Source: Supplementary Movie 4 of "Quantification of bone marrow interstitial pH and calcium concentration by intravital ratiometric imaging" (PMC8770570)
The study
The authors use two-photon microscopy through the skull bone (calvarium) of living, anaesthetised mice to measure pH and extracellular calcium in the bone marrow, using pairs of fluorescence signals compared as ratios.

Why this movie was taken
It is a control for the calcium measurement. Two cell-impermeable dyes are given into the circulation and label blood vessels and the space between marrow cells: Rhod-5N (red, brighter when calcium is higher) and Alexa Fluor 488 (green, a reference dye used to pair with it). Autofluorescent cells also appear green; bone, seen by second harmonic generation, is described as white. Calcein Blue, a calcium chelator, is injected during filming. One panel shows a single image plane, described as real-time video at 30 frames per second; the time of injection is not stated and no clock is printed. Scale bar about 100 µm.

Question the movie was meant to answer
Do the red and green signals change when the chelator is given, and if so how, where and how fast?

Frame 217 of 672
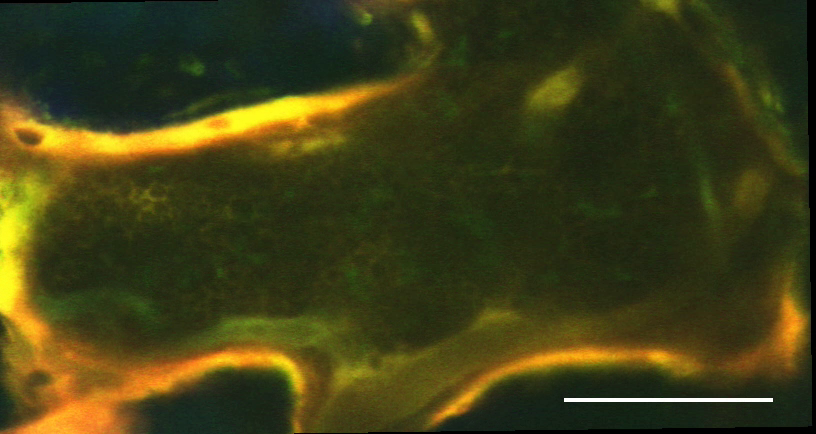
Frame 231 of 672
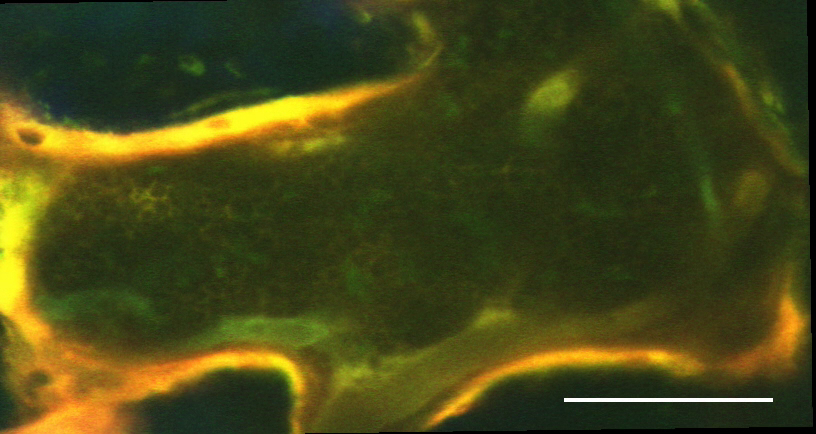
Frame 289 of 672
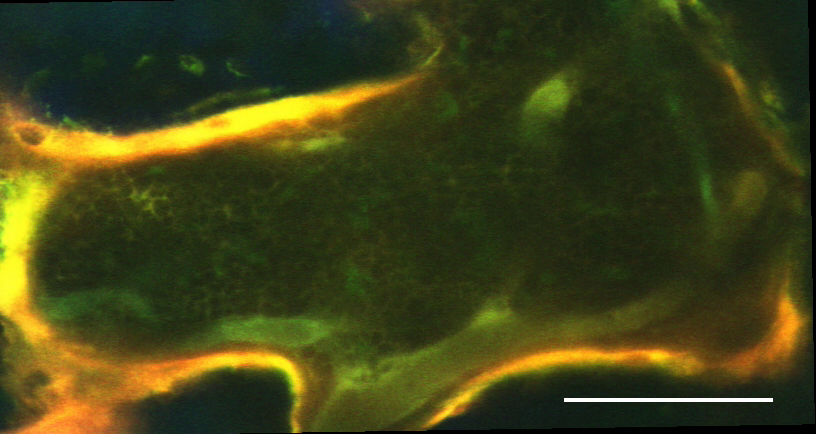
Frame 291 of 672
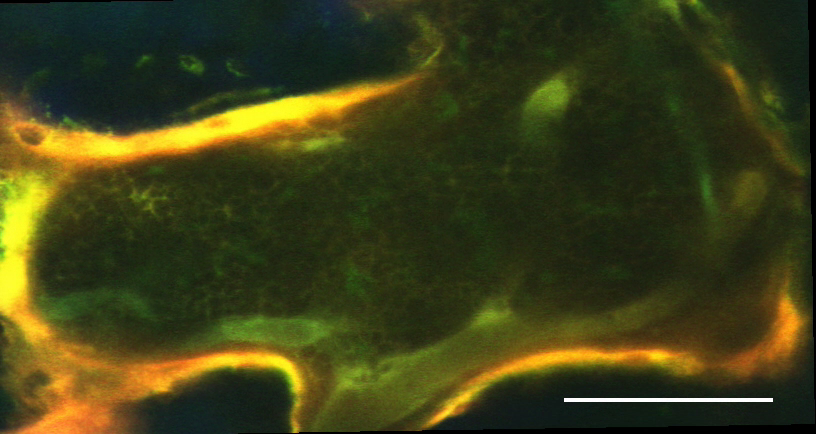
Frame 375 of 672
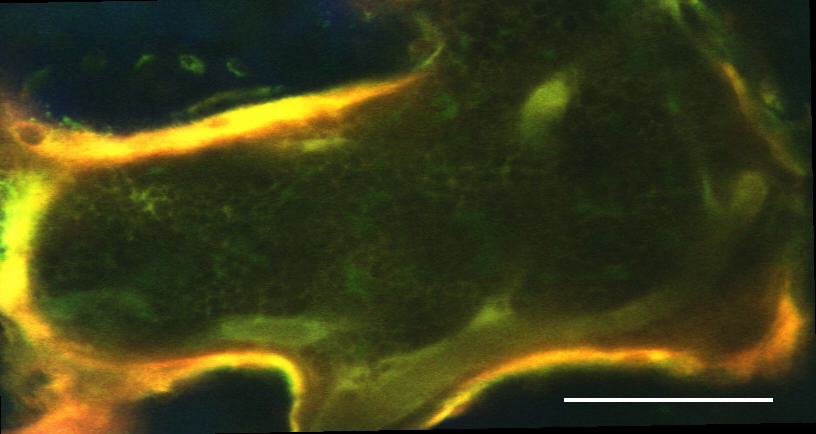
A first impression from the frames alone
The fast Rhod-5N fall in vessels could partly be dilution of dye by the injected bolus, with the matching Alexa Fluor 488 fall hidden by chelator spillover. In the frames, Rhod-5N falls by about a fifth within a second of Calcein Blue's arrival in vessels, then partly recovers as Calcein Blue fades. Calcium binding predicts this, but so does a dye-poor bolus displacing dye-laden plasma and then mixing. Alexa Fluor 488 should expose dilution, but its channel rises with the chelator's own fluorescence and cannot serve as a reference here. The slower, smaller and persistent fall between cells is harder to explain by bolus dilution alone. Vessel and mesh falls may therefore have different mixtures of causes, an inference the notes did not test.

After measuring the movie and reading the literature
Chelator glow hides whether the dye was diluted
In one movie of one mouse's bone marrow, the red calcium signal falls when a blue calcium-binding dye arrives, but the green reference signal rises with the blue one, so the movie cannot tell calcium removal from dilution by the injected fluid.

The test that would decide between calcium binding and dilution, a vehicle bolus or a measured spillover factor, does not exist in these data. What follows is what one movie of one cavity can show.

A chelator should lower Rhod-5N by taking calcium away; an injected bolus would lower it by thinning plasma dye. AF488 should tell them apart, because dilution lowers both dyes.

The red fall is real, but raw traces mislead. Extra light of nearly equal size covers bone and marrow in frames 213-293, and the plane moves in depth before and during arrival. After correction, red is down and green up in 201 of 209 tiles that gained blue, and in six of six vessel regions. The size depends on focus matching: an uncorrected earlier baseline leaves only -3% in two regions and +6% in one. The curved and lower vessels fall under every choice, by 18-35%, over about two to four seconds, not one. They and the sinus partly recover; the two right-hand vessels do not. Between cells the fall is slower and lasts. It is smaller in the branched patch, but in broader marrow that depends on the background subtracted.

Green rises with blue by more than the display colour of the blue channel can give. Calcein Blue light in the green detector is the likely cause, an inference. With the main baseline the green rise is more than half of the log ratio fall in five of six vessel regions for every floor tried, but not in the thin right vessel, and not in most estimates for broad marrow; by tiles it is 121-156 of 201. Fig. 2d plots only the ratio and Methods list crosstalk only between Rhod-5N and AF488. Fig. 2d is about ten times faster than this movie, so I cannot say that it carries the same error.

Can dilution be read out? Only with a known spillover factor. No AF488 loss needs 1.7-2.6 green per blue; equal loss needs 3.1-3.65. Bone fronts give 1.2-1.9, the mesh 2.8-3.0, one late vessel 4. A tile fit suggesting dilution fails its own controls.

So the first reader's caution holds: the reference is unusable here and dilution is neither shown nor excluded. The lasting fall between cells is hard to explain by a passing bolus, though loss of dye toward diluted plasma is not excluded. No other movie films an injection. The principle is ordinary; only its bearing on this validation experiment is new.

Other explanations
1. Calcium binding alone, 33%. For: low k at bone fronts; slow lasting fall between cells; Rhod-5N responds to calcium in vitro (Suppl. Fig. 6a). Against: mesh k allows AF488 loss; no control.
2. Mostly dilution, 17%. For: red follows blue and partly recovers in some vessels; tile fits give AF488 loss/Rhod-5N loss (delta) 0.95-1.14, 0.8-0.93 with other baselines, and 0.60-0.65 from changes after frame 297. Against: depth motion alone gives delta 1.1-1.3, and a simulation with true delta 0 plus half the measured motion returns 0.63, so these fits cannot count either way; bone-front k is too low for it.
3. Focus motion. Part of the frame 193-215 drop, and of the size in bulb, sinus and right bulb. Cannot make red fall while green rises.
4. Stray light. Explains the green bumps at 213-237 and 269-293, not the later plateau.
5. Photobleaching. Corrected marrow red is near flat before injection and levels off after about frame 400: unlikely.
6. Rhod-5N leak into green, 12% (Methods): mimics a small AF488 loss; not removable without detector gains.
7. Calcein Blue quenching Rhod-5N, or a pH change: untested.

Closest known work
Nearest: PMC8770570 (opened), the same experiment, reports the ratio fall as a calcium response. Left as new: the separate red and green courses, the likely Calcein Blue spillover, and that dilution is not excluded. PMC7322130 (opened, passages): background errors distort fura-2 calcium ratios in cultured neurons; same general class, different cause. PMC8456324 (opened, one passage): Rhod-5N as a calcium probe in hydrogel particles; no injection. PMC6886781 (abstract only): bleed-through with three or more dyes, worse in multiphoton. PMC3847469 (abstract only): plasma volume expansion after an intravenous load. Ten searches found no report of this spillover or of bolus dilution in this setting. That bleed-through corrupts ratios and a bolus dilutes a plasma tracer is established knowledge.

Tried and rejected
Tile regression for AF488 loss: fails its pre-injection null and simulation. Time-only fits after frame 297: delta 0.60-0.65, k 2.3-2.8 (29), open to slow focus change. First bone-edge k, about 1.2-3.2, included motion and border pixels (22); replaced by post-injection accumulation. Split-frame check found no selection bias, but k rises with threshold from 1.23 to 1.91 and the pixels are scattered (29, 38), so it is not a standard. Late bulb and right-hand vessels: red and green shift together; the late bulb needs k about 4, outside every other estimate (22). Saturated endosteal bands excluded (24% of red pixels in one). Red against blue order: no consistent lead. In my first version I left the right bulb out of the counts and did not vary the floor; both are now included (38).

